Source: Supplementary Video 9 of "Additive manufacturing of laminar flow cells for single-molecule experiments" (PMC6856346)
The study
The authors 3D-print small flow cells, close them with a glass coverslip, and test whether they suit single-molecule work with optical tweezers, bright-field and fluorescence microscopy. No living cells are filmed here.

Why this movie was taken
It tests a reservoir-based flow cell, in which side reservoirs open into a main channel, for handling DNA between beads (a "DNA dumbbell"). Streptavidin-coated polystyrene beads (about 1.76 µm) were pre-incubated with a 12 kb lambda-DNA fragment carrying biotin at one end and digoxigenin at the other, then mixed with anti-digoxigenin beads (about 0.9 µm) and loaded in one reservoir. The opposite reservoir holds YOYO-1, a dye that fluoresces when bound to DNA. Several steerable infrared traps can hold beads; flow in the main channel can be switched on or off. Unstained DNA is not visible in bright field. The first and last frames are grey bright-field-like views; fluorescence sections are expected from the legend. Frame interval, playback speed and scale of this video are not stated.

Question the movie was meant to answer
How do the beads of the two sizes behave when trapped, moved and exposed to flow, and is any DNA signal seen, and where?

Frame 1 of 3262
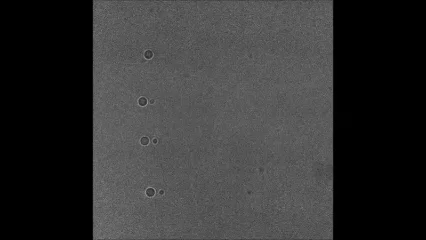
The system is a DNA dumbbell being assembled: one 12 kb lambda-DNA molecule meant to bridge two beads. Its biotin end binds almost irreversibly to streptavidin on the larger bead, and its digoxigenin end is held, more weakly, by antibody on the smaller one. Infrared traps act as soft springs on the beads, so separating them pulls on the DNA, while flow drags on beads and tether alike. Fully extended, 12 kb of B-form DNA spans about 4 µm, but relaxed it coils up far shorter. YOYO-1 from the opposite reservoir should intercalate and make any DNA fluoresce. The experiment asks which beads behave as linked partners, and whether DNA lies between them or merely coats them.

At present four large beads stand well apart in a rough column, probably each in its own trap, and three have a small bead beside them, all on the same side. Taking the large beads as 1.76 µm, the gaps between surfaces are roughly 0.5–1 µm, so any DNA linking them would be slack. The shared orientation could reflect flow pulling tethered small beads downstream, or small beads held in separate traps; one frame cannot decide. The fainter small bead probably sits at a different height. The lone large bead has no visible partner. Unstained DNA is invisible here, so tethering remains unproven.

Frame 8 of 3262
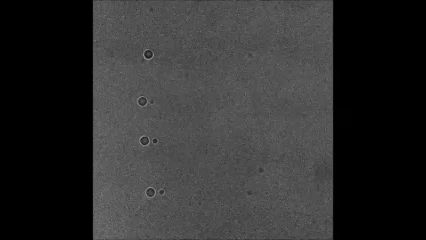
The beads hold their arrangement: all four large beads keep their places, and the three small ones keep the same side and nearly the same gap from their partners, with shifts no larger than frame-to-frame jitter. This steadiness says something about the small beads. In water, a free 0.9 µm bead diffuses by roughly half a micrometre in a quarter of a second, and a slack 12 kb DNA tether would do little to stop it wandering around its partner. If these frames span about that long, which is not stated, the small beads are probably confined by traps of their own, or pulled steadily downstream by flow on a tether. No particle is seen drifting past to show whether flow is on; the faint specks far from the beads stay put and may be stuck to a surface. Tethering is still untested, because no pair has been pulled apart.

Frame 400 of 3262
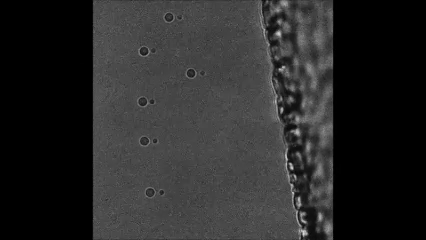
The dumbbells are being built pair by pair and then carried through the reservoir. A fifth large bead is captured, then gains a small partner; the formerly lone large bead is shifted slightly and gains one too, after a small bead approaches it. A sixth large bead follows, first alone, then paired, making six pairs. Because small beads arrive after their large partners, their common side probably reflects trap placement rather than flow pulling on tethers, the alternative I left open earlier. A spare small bead holds position at the edge of the field, and a small bead, probably the same one, is then seen partway toward the sixth large bead before that pair is complete. The spare therefore probably sat parked in a trap until its trap was steered there.

A rough edge, probably the printed reservoir wall, then enters and advances while the pairs keep their spacing: the chamber moves, and the traps hold the beads against fluid drag. The on-screen caption confirms transport out of the reservoir. Parking antibody beads within reach of DNA-coated ones would let digoxigenin ends find them, but no pair has been stretched, so tethering remains unproven.

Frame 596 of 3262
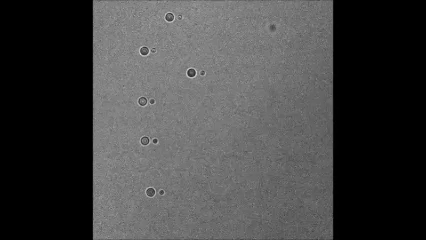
The six bead pairs are carried along and past the reservoir border, probably toward the main channel, where fewer loose beads can fall into the traps and foul a dumbbell. A caption now confirms that the rough edge is the reservoir's border. Its tilt reverses as it slides by and leaves view, so the pairs are probably rounding a curved edge.

This passage tests how the small beads are held. One notch in the border, if correctly matched between frames, moves mainly along the edge, so the fluid would drag the beads roughly across the pair axis. A small bead held only by DNA should swing downstream, yet all six keep their side and gap. That strengthens the case for separate traps on the small beads. It says nothing about whether DNA joins them.

A few stray, mostly out-of-focus particles appear briefly, one right beside a large bead, but none remains with a pair.

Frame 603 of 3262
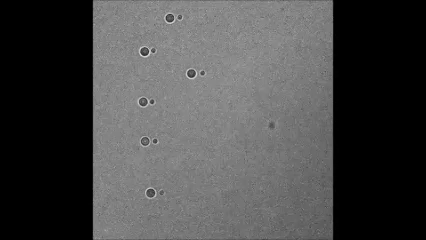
The trapped pairs hold against fluid moving past them. A defocused stray particle, probably the same one in both frames, jumps about 20 µm almost exactly across the pair axis (taking the large beads as 1.76 µm). It makes this jump early and is not displaced further afterwards; the view may simply be repeated, so I read no speed or halt from it. Stage motion and channel flow would look alike here.

All six large beads shift about 0.1–0.2 µm in the particle's direction, while the small ones shift about half as far on average, though unevenly from bead to bead. That is probably drag balanced by trap stiffness: a larger bead feels about twice the Stokes drag at the same speed. Because the shift is so small, a slight focus change could contribute.

No small bead swings round to trail its partner, as one held only by DNA should. This independently supports separate traps, but leaves tethering untested, since no pair has been pulled apart.

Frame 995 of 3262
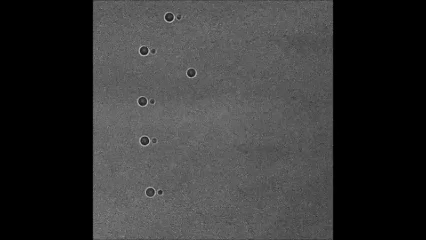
One dumbbell has lost its small bead, and the escape itself is visible. The antibody bead of the offset pair turns bright-centred and blurred, appears about 2.6 µm from its partner's centre, then drifts away, ever more out of focus, until roughly 10 µm separates it from the large bead, which stays trapped throughout. This is the first informative test of a tether: with both radii added, an intact 12 kb DNA should keep the centres within about 5 µm (scaling from the large bead). The pair therefore had no lasting link, either because DNA never bridged it or because a bond, perhaps digoxigenin–antibody, gave way. A stray passing just as the bead vanished is possible but less likely, since the blur is continuous with the bead's position.

The loss follows a sudden step in which several small beads, including this one, move slightly closer to their partners, by up to about 0.35 µm. The small-bead traps were probably re-set, and this bead may have been dropped in the process; drag as the chamber moves is the alternative.

The other five pairs hold, and their spacings have become more alike, as expected if evenly offset traps set them. They remain unstretched, so tethering there is still open. The field darkens at the end, but no DNA fluorescence is visible yet.

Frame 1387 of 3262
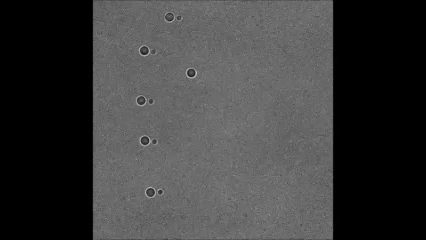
The dumbbells have been carried into the staining compartment: a caption says they are moving inside the DNA staining reservoir as its curved border passes. There, YOYO-1 should diffuse to any DNA and intercalate, brightening and lengthening it. Keeping dye and beads in opposite reservoirs lets the DNA be captured before it is stained. Bright field cannot show whether staining has begun.

All five pairs survive the crossing, and the unpaired large bead stays alone. Once the border is gone, all five gaps widen, by roughly 0.2–0.6 µm, then return. In four pairs the small bead moves while its partner hardly does; in the third the large bead moves first. This is probably deliberate trap steering, though flow along the pair axis is possible. Even at their widest, surfaces lie only about 1 µm apart, too close to pull a 12 kb tether taut, so tethering remains unproven.

The darkening noted earlier was probably shading near the border, since the field brightens after it passes.

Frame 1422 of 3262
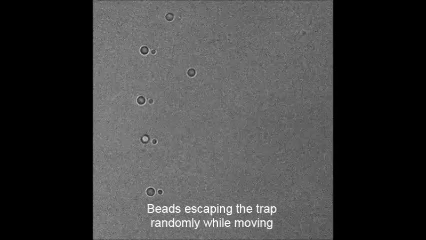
The traps are now struggling to hold the beads, and the caption says beads escape at random while moving. The large beads pale together, briefly recover their dark centres, then pale again, while several small partners stay dark. A focus change alone would not explain such mismatched responses, so some large beads are probably rising or sinking in their traps. Drag can push a bead off the beam axis, where the weaker axial hold lets radiation pressure shift it in depth.

The large bead of the fourth pair is strained most: its centre turns bright and it shifts about 0.3 µm across the pair axis, while its small partner stays put. That again fits independent trapping, and a slack DNA would allow it. The topmost small bead fades to a barely visible speck, so it is either leaving its trap or far out of focus; no escape is complete yet.

The caption makes trap failure a likelier cause of the earlier bead loss. Tethering stays unproven, and bright field cannot report YOYO-1 staining.

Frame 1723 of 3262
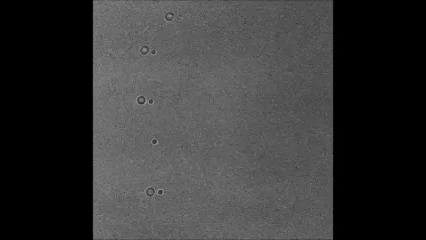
Two large beads are lost, leaving four pairs and one solitary small bead. The strained large bead of the fourth pair goes first, and a dark, increasingly blurred object, almost certainly that bead, leaves its trap across the pair axis and then drifts off past the large-bead side until about 10 µm from its small partner. The small partner stays exactly in place throughout, so it must sit in its own trap. An intact 12 kb DNA should have held the centres within about 5 µm, so this pair had no lasting tether by then; the growing blur means the free bead moves steadily away in depth as well.

The unpaired large bead is lost later, as the reservoir border and stray particles pass. It turns bright-centred and shifts about 1 µm, is about 3 µm from its trap next, then about 11 µm away and blurred. Strays nearby move the same way, so moving fluid probably dragged it out after it had slipped along the trap axis. The border's return shows that the pairs are being carried past a reservoir edge again, probably out of the staining reservoir.

The other large beads brighten and recover, the topmost strongly, so not every depth shift ends in escape. The topmost small bead darkens and fades repeatedly, so it had not left earlier. DNA remains untested in the surviving pairs.

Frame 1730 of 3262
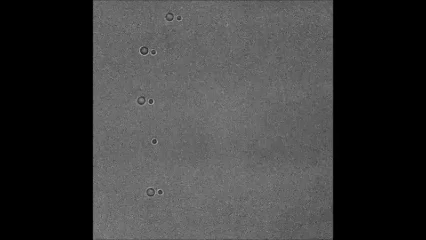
The remaining beads stay trapped, with no further loss: four pairs and the solitary small bead all keep their places, and lateral shifts stay within about 0.1 µm, close to jitter. What changes is probably their depth. The topmost small bead, barely visible before, is dark and distinct again, and the second pair's large bead turns from a bright centre to a dark one within a few frames, while the third pair's large bead pales slightly. Neighbours changing in opposite directions argue against a focus change alone. Each bead is probably moving along the axis of its own trap, where optical tweezers generally hold more weakly than sideways, driven by thermal motion or residual drag.

The quick recoveries show that these excursions can be reversible, so a faded bead is not necessarily escaping. Pair spacing is unchanged, so nothing here stretches a DNA, and tethering and YOYO-1 staining both remain untested.

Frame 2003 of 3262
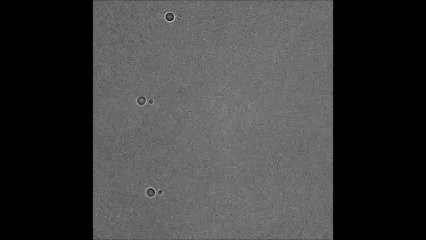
Main-channel flow now adds steady drag on the trapped beads, and the caption gives it as 2 µl/min. Three pairs survive. The second pair comes apart one bead at a time. Just as the flow caption appears, its large bead turns bright-centred and leaves across the pair axis, reaching about 7 µm and then some 10 µm from its small partner, which stays put. That exceeds the reach of 12 kb of DNA, so this pair had no lasting tether. The orphaned small bead then turns bright-centred, slips out as well and is swept along the pair axis, beyond the small-bead side. The older solitary small bead brightens, escapes and is carried the same way across the field.

These two tracks report the flow direction: it runs from large bead toward small bead, so freed small beads go downstream. The untethered ones keep going and never return, which is what a small bead without DNA should do.

The surviving large beads become bright-centred under flow, probably pushed along their trap axes, then all turn dark at once. That abrupt common change could be refocusing, a cut in the recording or the flow stopping. Their gaps stay the same, so the traps still set bead positions against the flow, and no tether is visibly stretched. The topmost small bead is barely visible again. DNA staining remains unseen.

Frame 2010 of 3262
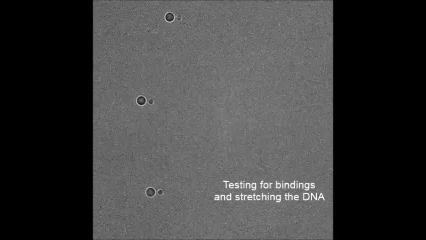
The direct test of a DNA link is about to begin: a caption announces testing for bindings and stretching of the DNA, but no bead has yet been pulled. All three surviving pairs keep their spacing, with shifts no larger than jitter. Surfaces still lie only about 0.5 µm apart, so a 12 kb molecule between them would be slack and exert almost no force.

Stretching should separate the possibilities. An untethered small bead would follow its own trap freely. A bead joined by one DNA should resist only as the surfaces approach roughly 4 µm apart, where DNA stiffens steeply, and then drag its partner or be pulled from its trap. Intercalated YOYO-1 would push that limit somewhat further out.

The middle pair's large bead darkens slightly while its small partner pales, and the topmost small bead is marginally clearer, probably small depth fluctuations. Tethering and staining remain unproven.

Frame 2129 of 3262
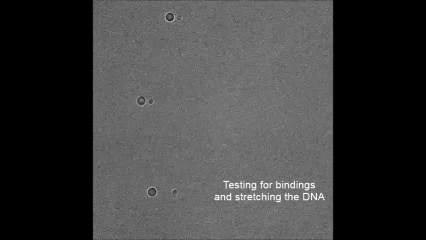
One dumbbell now shows the first behaviour that suggests a DNA link. The small bead of the lowest pair is drawn steadily away along the pair axis, by about 2.7 µm, and slows at the end. Its large partner barely moves at first, then follows by about 0.3 µm, mostly once the surfaces are more than about 2 µm apart. The large beads of the other two pairs, which are not being stretched, stay in place, so a general flow change is unlikely.

The delay fits a polymer that is slack when coiled and pulls harder as it straightens. The gap is now roughly 3–3.5 µm, short of the 4 µm limit, where DNA force should probably still be below a piconewton. A shift this large therefore needs a soft trap, and my scale is approximate. Deliberate steering of the large bead's trap remains possible.

The small bead has not been pulled free, so any link has held. The large beads pale together once and recover, probably from focus or common axial drift. YOYO-1 staining remains unseen.

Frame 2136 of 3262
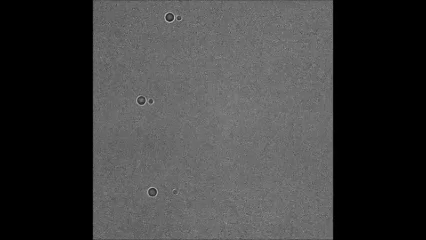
The stretched pair is being held rather than pulled further. The lowest pair's centres stay about 4.4 µm apart, leaving roughly 3.1 µm between surfaces, and both beads shift together by no more than about 0.1 µm, close to jitter. The large bead keeps its small displacement toward its partner instead of springing back. A DNA tether held at constant extension would do this, since its pull would keep balancing the trap, but so would a large-bead trap that had been steered there. The hold therefore shows only that nothing has visibly snapped or slipped. Returning the small bead would be more telling, because a tethered partner should relax back with it.

The stretched small bead pales while the topmost small bead darkens again, so at least one is probably moving along its trap axis. The two upper pairs stay close together and are still untested. YOYO-1 staining cannot be judged in bright field.

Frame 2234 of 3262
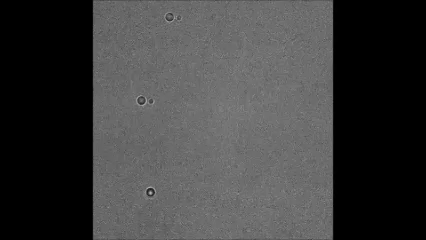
The stretched dumbbell snaps back, and its beads end up in a single trap. The small bead of the lowest pair leaves its extended position and travels inward to touch its partner, closing a separation of about 4.4 µm many times faster than it had been drawn out. The large bead has already sprung back by about 0.3 µm while the small one is still nearly 3 µm away, undoing its earlier displacement. This is how a tether should fail mechanically: DNA tension pulls the small bead out of its trap, the tension drops, the large bead recoils and the coiling DNA reels its partner in. Earlier small beads that escaped without a link went off instead and did not return, which strengthens the case. Rapid steering of the small-bead trap could still imitate the return.

The small bead turns bright-centred on the way, having shifted in depth, and rests in contact at about 1.3 µm between centres, close to the sum of the two radii. It then slides over the large bead and stays as a bright spot that wanders across it, so both now share one trap. Optical attraction could complete this last step without DNA.

The two upper pairs stay unstretched. The topmost small bead fades out, then returns, another reversible depth excursion. No DNA signal is visible.

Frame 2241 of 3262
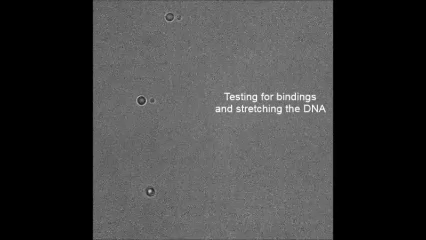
A second dumbbell is probably starting its stretch test: the small bead of the middle pair moves outward by about 0.2 µm, slightly more than jitter, while its large partner stays in place. That absence of response does not argue against a DNA link, because only about 0.7–0.8 µm separates the surfaces and a 12 kb tether would still be slack. The caption announces binding and stretching tests again, which fits deliberate steering of this small bead's trap, though one small step could still be a fluctuation.

In the lowest pair, the bright spot remains over the large bead and has shifted across it, with no separate small bead nearby. This persistence fits two beads sharing one trap and jostling by thermal motion, but a single bead displaced in depth remains possible. The topmost pair keeps its spacing, and no DNA signal is visible.

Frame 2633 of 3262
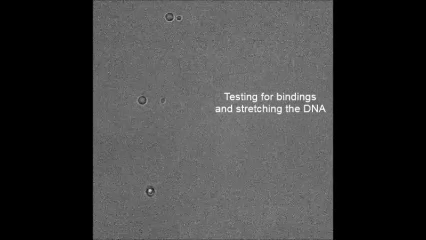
The middle dumbbell is stretched, snaps back and is stretched again, which makes it a repeatable test for a tether. Its small bead is drawn outward slowly until the centres are about 4.2 µm apart, so the earlier small step was the start of steering. It then falls back to within about 2 µm in a small fraction of the time the pull took, bright-centred and slightly off the pair axis, recovers its dark focus and is drawn out again to about 4 µm.

The large bead follows in proportion. It moves only about 0.1 µm toward its partner at a separation of 3.3–3.5 µm, about 0.3 µm near 4.2 µm, returns to its starting place with the snap-back, and is pulled over again in the second stretch. These shifts are several times its jitter of about 0.05 µm, and the topmost large bead shows none of them. Such a rise fits a coiled 12 kb DNA straightening: with 2.1 and then 2.9 µm between surfaces, its tension should grow from about 0.1 to 0.25 pN. Optical attraction between traps should weaken with separation, opposite to this. Coordinated steering is still possible, but would have to copy this curve twice.

Unlike the lowest pair, the small bead does not merge with its partner. The topmost pair remains untested, and no DNA fluorescence is visible.

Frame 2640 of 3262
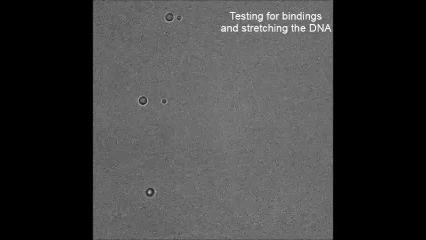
The middle dumbbell is drawn a little further and then sits near its widest extension, with the centres just over 4 µm apart. Its small bead moves outward by about 0.3 µm and the large bead follows by about 0.15 µm, while the other two large beads do not shift that way. This is the direction a DNA tether would pull, and it continues the rise of large-bead displacement with separation seen during the stretch, although so small a step adds little by itself. The small bead also darkens, probably a depth change within its trap.

The caption now sits beside the topmost pair, which suggests that pair is tested next, yet its spacing is unchanged, so any DNA there would still be slack. In the lowest pair the bright spot is broader and nearer the large bead's centre, as two beads jostling in one trap would show. No DNA fluorescence is visible.

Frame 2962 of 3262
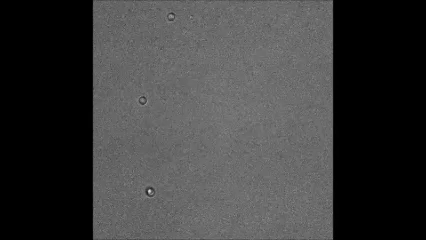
The last pair is now stretched, and its large bead also follows. The topmost small bead is drawn outward along the pair axis until the centres are nearly 4 µm apart, mostly early in the interval, and is then held there. The large bead moves about 0.35 µm toward it, mainly in the later part of the pull, and stays displaced, while the other two large beads do not move this way. That is the delayed, pair-specific response a tether would give, now seen in some form in all three surviving pairs. With about 2.5 µm between surfaces, though, 12 kb of DNA should pull with only 0.1–0.2 pN, so the shift requires a very soft trap; coordinated steering could also explain it.

The middle dumbbell stays extended. Its small bead fades, returns dark and fades again near the end, and the topmost small bead also comes and goes. Because the middle small bead returns to the same place and its large partner keeps its displacement, it is probably moving up and down in its trap under tension rather than escaping; had it been lost, the large bead should have recoiled.

The upper large beads pale, and the caption has gone, so the test may be over. No DNA fluorescence is visible.

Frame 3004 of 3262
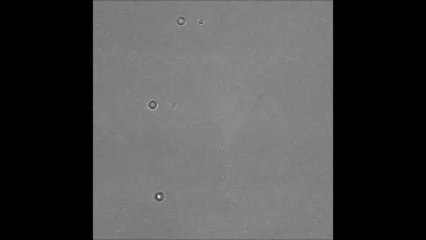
Both upper dumbbells are being held at full extension while the optics are changed, probably in preparation for fluorescence: the caption says a folding mirror is being removed from the beam path. A shadow crosses the field, after which all the beads appear displaced together by about 2 µm. That shift is in the image rather than drag, because relative bead positions stay within about 0.1 µm.

The middle small bead is visible again almost at once, still at full extension, so it remains in its trap. Both pairs keep their centres about 4 µm apart, and the topmost large bead keeps its displacement toward its partner, as steady tension or a fixed trap would allow. The lowest large bead keeps its bright spot, with no separate partner.

The extended pairs are well placed for the next test. YOYO-1 on a bridging DNA should give a line between the beads, whereas DNA merely coating a bead should glow around it. No DNA signal is visible yet.

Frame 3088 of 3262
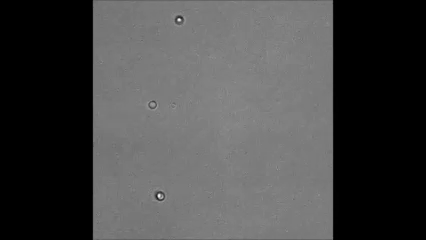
The topmost dumbbell collapses, and its large bead springs back as it does. Its small bead first turns bright-centred at full extension, so it was probably displaced along its trap axis. It then jumps to nearly touching its partner, slightly off the pair axis, and by then the large bead has returned by about 0.4 µm, undoing the shift seen during stretching. The middle pair's large bead stays put, so this recoil is specific to the released pair and strengthens the case for a DNA link.

Most likely the small bead left its trap and the tether reeled it in, because the return is far quicker than the pull and resembles the snap-backs of the other two pairs; steering both traps back is the alternative. The small bead then rests in contact and merges into a bright spot over the large bead, as the lowest pair's did, though optical attraction alone could complete the final merger.

The middle pair stays extended, its small bead fading and recovering. Bright field still reveals no DNA signal.

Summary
A DNA dumbbell joins a streptavidin bead and an antibody bead through one 12 kb DNA molecule, with optical traps acting as springs on both. Times are frame numbers, because no interval is given. Four large beads and three small partners (frame 1) grew to six pairs by 400, then left their reservoir by about 596. One small bead escaped at about 655, leaving five pairs, which entered the staining reservoir by 1387. Large beads then escaped at about 1429, 1573 and 1795, and two small beads were swept off after main-channel flow began (1801–1957), leaving three pairs. Each was then stretched in turn (from about 2020, 2234 and 2640): drawing the small bead outward was followed by a shift of the large bead toward it. All three snapped back abruptly with recoil of the large bead (about 2143, 2503, 3037); the lowest and topmost pairs merged into one trap, while the middle pair was stretched again and held. At about 3091 the view switches to fluorescence, captioned as such. From about 3103 both beads of the middle pair and the merged lowest pair glow, and a thin line joins the middle pair's beads from about 3139 until the end.

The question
The movie answers this largely. Beads of both sizes can be trapped, carried across reservoir borders (400–596, 995–1387) and held in flow (1801–2003), though many escape. Small beads sit in their own traps, because two stayed in place after their large partners had left. DNA signal is seen in two places. It coats beads: the large beads glow strongly, the small middle bead more weakly, soon saturating the camera. It also lies between beads: the line in the middle pair spans the roughly 4 µm between bead centres and is about ten times brighter than the same distance on the large bead's opposite side, so it is not merely glare. YOYO-1-stained DNA therefore bridges this pair, which agrees with its earlier pull and recoil. Whether the line is one molecule or several cannot be told. The merged lowest pair glows without a clear line, apart from a few flickering points at its edge late on (after about 3205). The topmost pair shows no signal, either because the excitation does not reach it or because it is unstained; the movie does not say which. The gradual brightening (3103–3175) is probably the illumination being raised or aligned rather than dye binding, since the pairs had probably left the staining reservoir long before, but this is a guess.

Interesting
First, tethered and untethered pairs behave differently when a bead comes free. In lost pairs the beads separated to 7–10 µm or more (655–673, 1429–1465, 1789–1801), beyond the reach of 12 kb of DNA, whereas in all three stretched pairs the small bead jumped back to its partner and the large bead recoiled. I am fairly confident that this marks a DNA link, and the fluorescent line supports it directly in the middle pair. Repeating the pulls with DNA-free beads, with the large-bead trap fixed, would exclude coordinated steering.

Second, the middle pair's large bead shifted about 0.1 µm at 3.3–3.5 µm between centres and about 0.3 µm near 4.2 µm, in proportion to the tension expected from a slack 12 kb polymer (about 0.1 to 0.25 pN). I am moderately confident, since scale and trap stiffness are uncalibrated. YOYO-1 also lengthens DNA, by up to about a third at saturation (PMC3799460), so stained tethers should be slacker than this estimate. Calibrated force–extension curves before and after staining would test it.

Third, at least three of the six assembled pairs had no lasting link. Whether DNA never bridged them or the digoxigenin–antibody bond broke is unknown. Varying DNA density and contact time, and measuring bond lifetime under constant force, would separate these.

